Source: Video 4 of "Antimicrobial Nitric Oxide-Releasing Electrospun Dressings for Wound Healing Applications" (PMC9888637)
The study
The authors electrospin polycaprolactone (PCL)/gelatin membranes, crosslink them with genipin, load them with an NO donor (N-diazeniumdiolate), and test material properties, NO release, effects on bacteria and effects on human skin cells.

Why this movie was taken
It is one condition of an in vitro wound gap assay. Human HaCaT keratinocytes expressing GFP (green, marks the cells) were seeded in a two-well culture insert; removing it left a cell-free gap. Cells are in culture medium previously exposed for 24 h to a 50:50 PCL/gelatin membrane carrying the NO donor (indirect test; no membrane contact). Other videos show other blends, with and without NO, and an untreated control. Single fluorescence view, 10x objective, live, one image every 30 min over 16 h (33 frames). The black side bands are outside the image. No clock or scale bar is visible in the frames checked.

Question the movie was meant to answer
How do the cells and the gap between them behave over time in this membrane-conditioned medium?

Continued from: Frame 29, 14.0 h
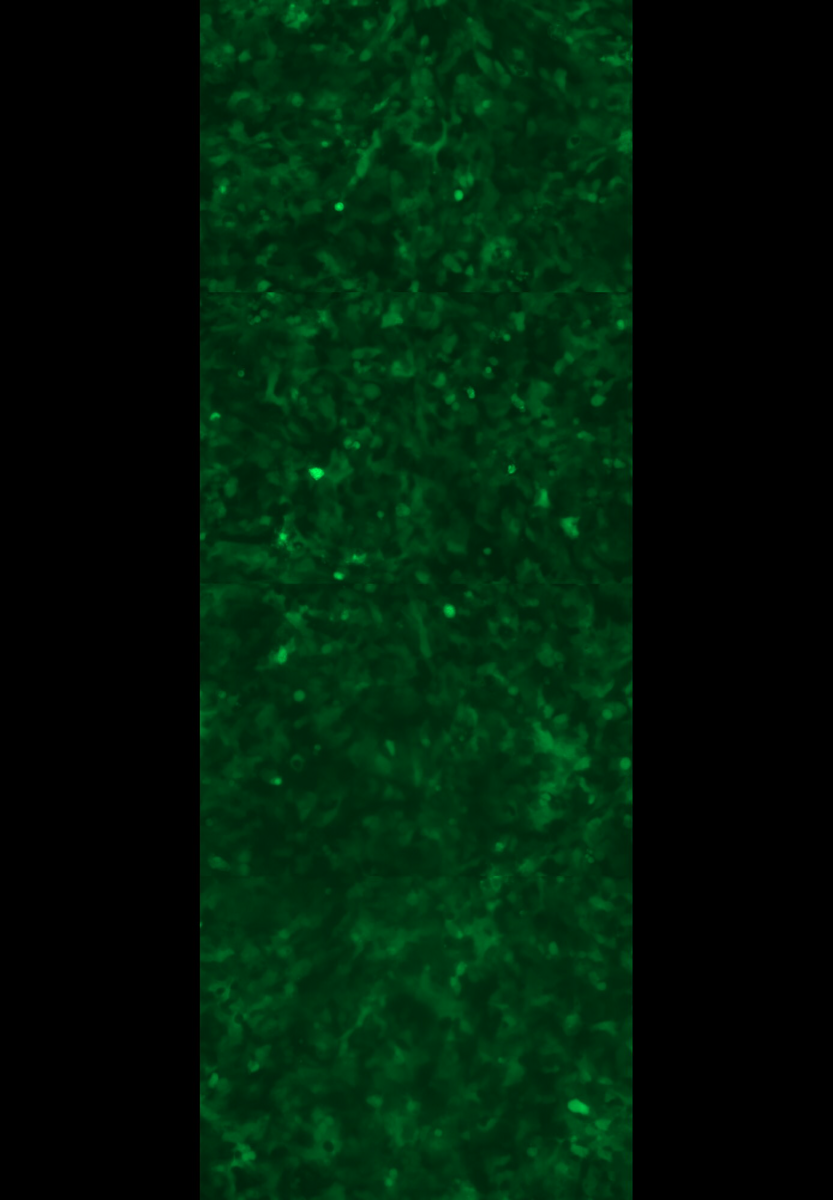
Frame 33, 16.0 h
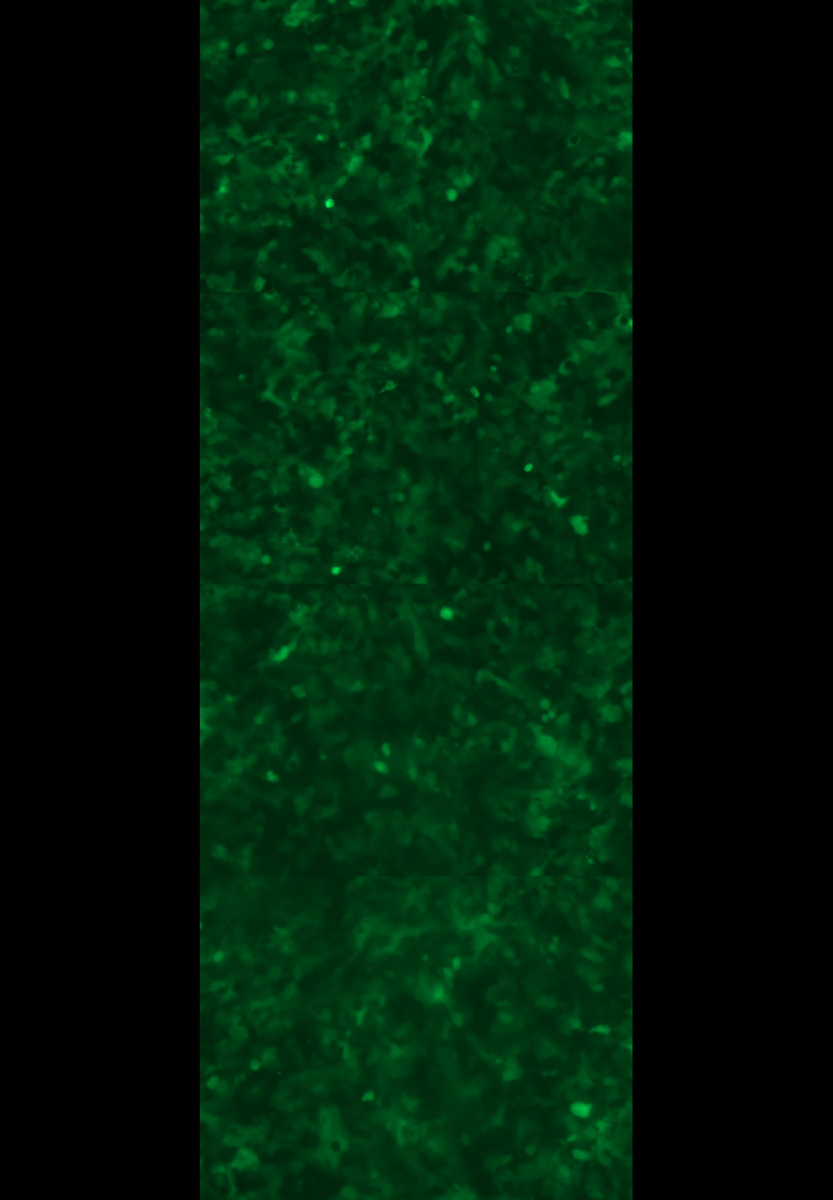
The closed keratinocyte sheet holds through the end of the recording, with no reopening along the former gap. The compact cells flanking the last-closing region drift together while keeping their distance, supporting crowding and contact inhibition as the brake on closure movements.

Single cells keep changing. Behind the former margin, beside a compact cell that stays round throughout, another rounds up at 14.5 h, brightens at 15.0 h, dims and disappears by 16.0 h. This could be brief mitotic rounding and respreading, but no daughter pair is resolved, so detachment remains possible. Near the seam, two small compact bodies lie together from 15.0 to 16.0 h, possibly daughters or fragments, and another round cell goes to small pieces at 15.5 h, favouring apoptosis. The cell that contracted at 13.5 h becomes knobbly by 15.0 h, then a smooth sphere that dims and enlarges by 16.0 h with a smaller body beside it. Blebbing followed by swelling and GFP leakage would fit, but recovery or division is not excluded because it has not flattened. A ragged body fades, probably as apoptotic remains disperse or lose GFP.

The conditioned medium therefore permits full closure by 12 h and a stable sheet afterward, despite scattered probable death. Whether it speeds closure or raises death requires the untreated and NO-free controls.

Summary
HaCaT keratinocytes behave as a coupled epithelium: cells at a free edge crawl into open space, junctions probably transmit their pull to followers, and contact ends the advance. At 0 h, two confluent sheets faced a gap occupying roughly two fifths of the field. Both sheets were moving by 2 h and sped up until about 6 to 7 h, with cells several rows back keeping pace and no multicellular fingers. One cell stood ahead of its row from the start and made the first contact between 6.5 and 7 h; the sheets had joined along about half the gap's length by 8 h. The part still open had not started wider: its margins had advanced more slowly. It then narrowed along its whole length, and the sheet was continuous by 12 h. Convergence slowed sharply from 9 h, stopped around 11.5 to 12 h and then reversed very slightly, consistent with contact inhibition and crowding. Throughout, scattered cells rounded, respread or broke into knobs, the last suggesting apoptosis. No lasting holes followed, and the sheet stayed closed to 16 h.

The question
The keratinocytes migrate collectively in this conditioned medium, close the last of the gap between 10 and 12 h, and keep it closed to 16 h. The movie answers the descriptive question clearly: the 0, 4 and 8 h frames show progressive narrowing and joining, the 12 h frame shows closure, and the 16 h frame shows stability. It answers only partly what the medium does. Five other recordings in the series, whose conditions are unlabelled, also close within 16 h, and the peak approach speed here lies within their range. That gives no sign of marked slowing, but single fields with different starting gaps cannot assign speeding, slowing or toxicity to NO. Migration can account for most of the closure; GFP alone cannot measure the contribution of division, NO dose or viability. One field also says nothing about variability.

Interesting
1. Stretches of similar starting width close hours apart, because the sheets advance faster along one half from the outset. Local density, adhesion or the fraction of polarised edge cells could set this pace. Confidence is high for the speed difference and low for its cause. Nuclear labelling, traction mapping and a division blocker would separate migration, spreading and proliferation.

2. Probable apoptosis continues after closure without leaving holes. Neighbours may extrude dying cells and seal the sites; crowding or the medium could trigger death. Knobbly, fragmenting cells also occur in two other recordings examined closely, so they are not unique to this one. Confidence is moderate for apoptosis and low for cause. A caspase-3/7 reporter, confocal side views and matched controls would test this.

3. Some compact cells stay round for hours yet travel with the sheet, then stop as it does. They may be weakly adherent passengers, making them tracers of tissue flow. One rounded cell, followed from the first frame, fragments abruptly at 13 h, so long rounding can end in probable death. Confidence is high for the shared movement and low for their state. Membrane and viability dyes, adhesion staining and confocal tracking would distinguish passengers from crawling cells.

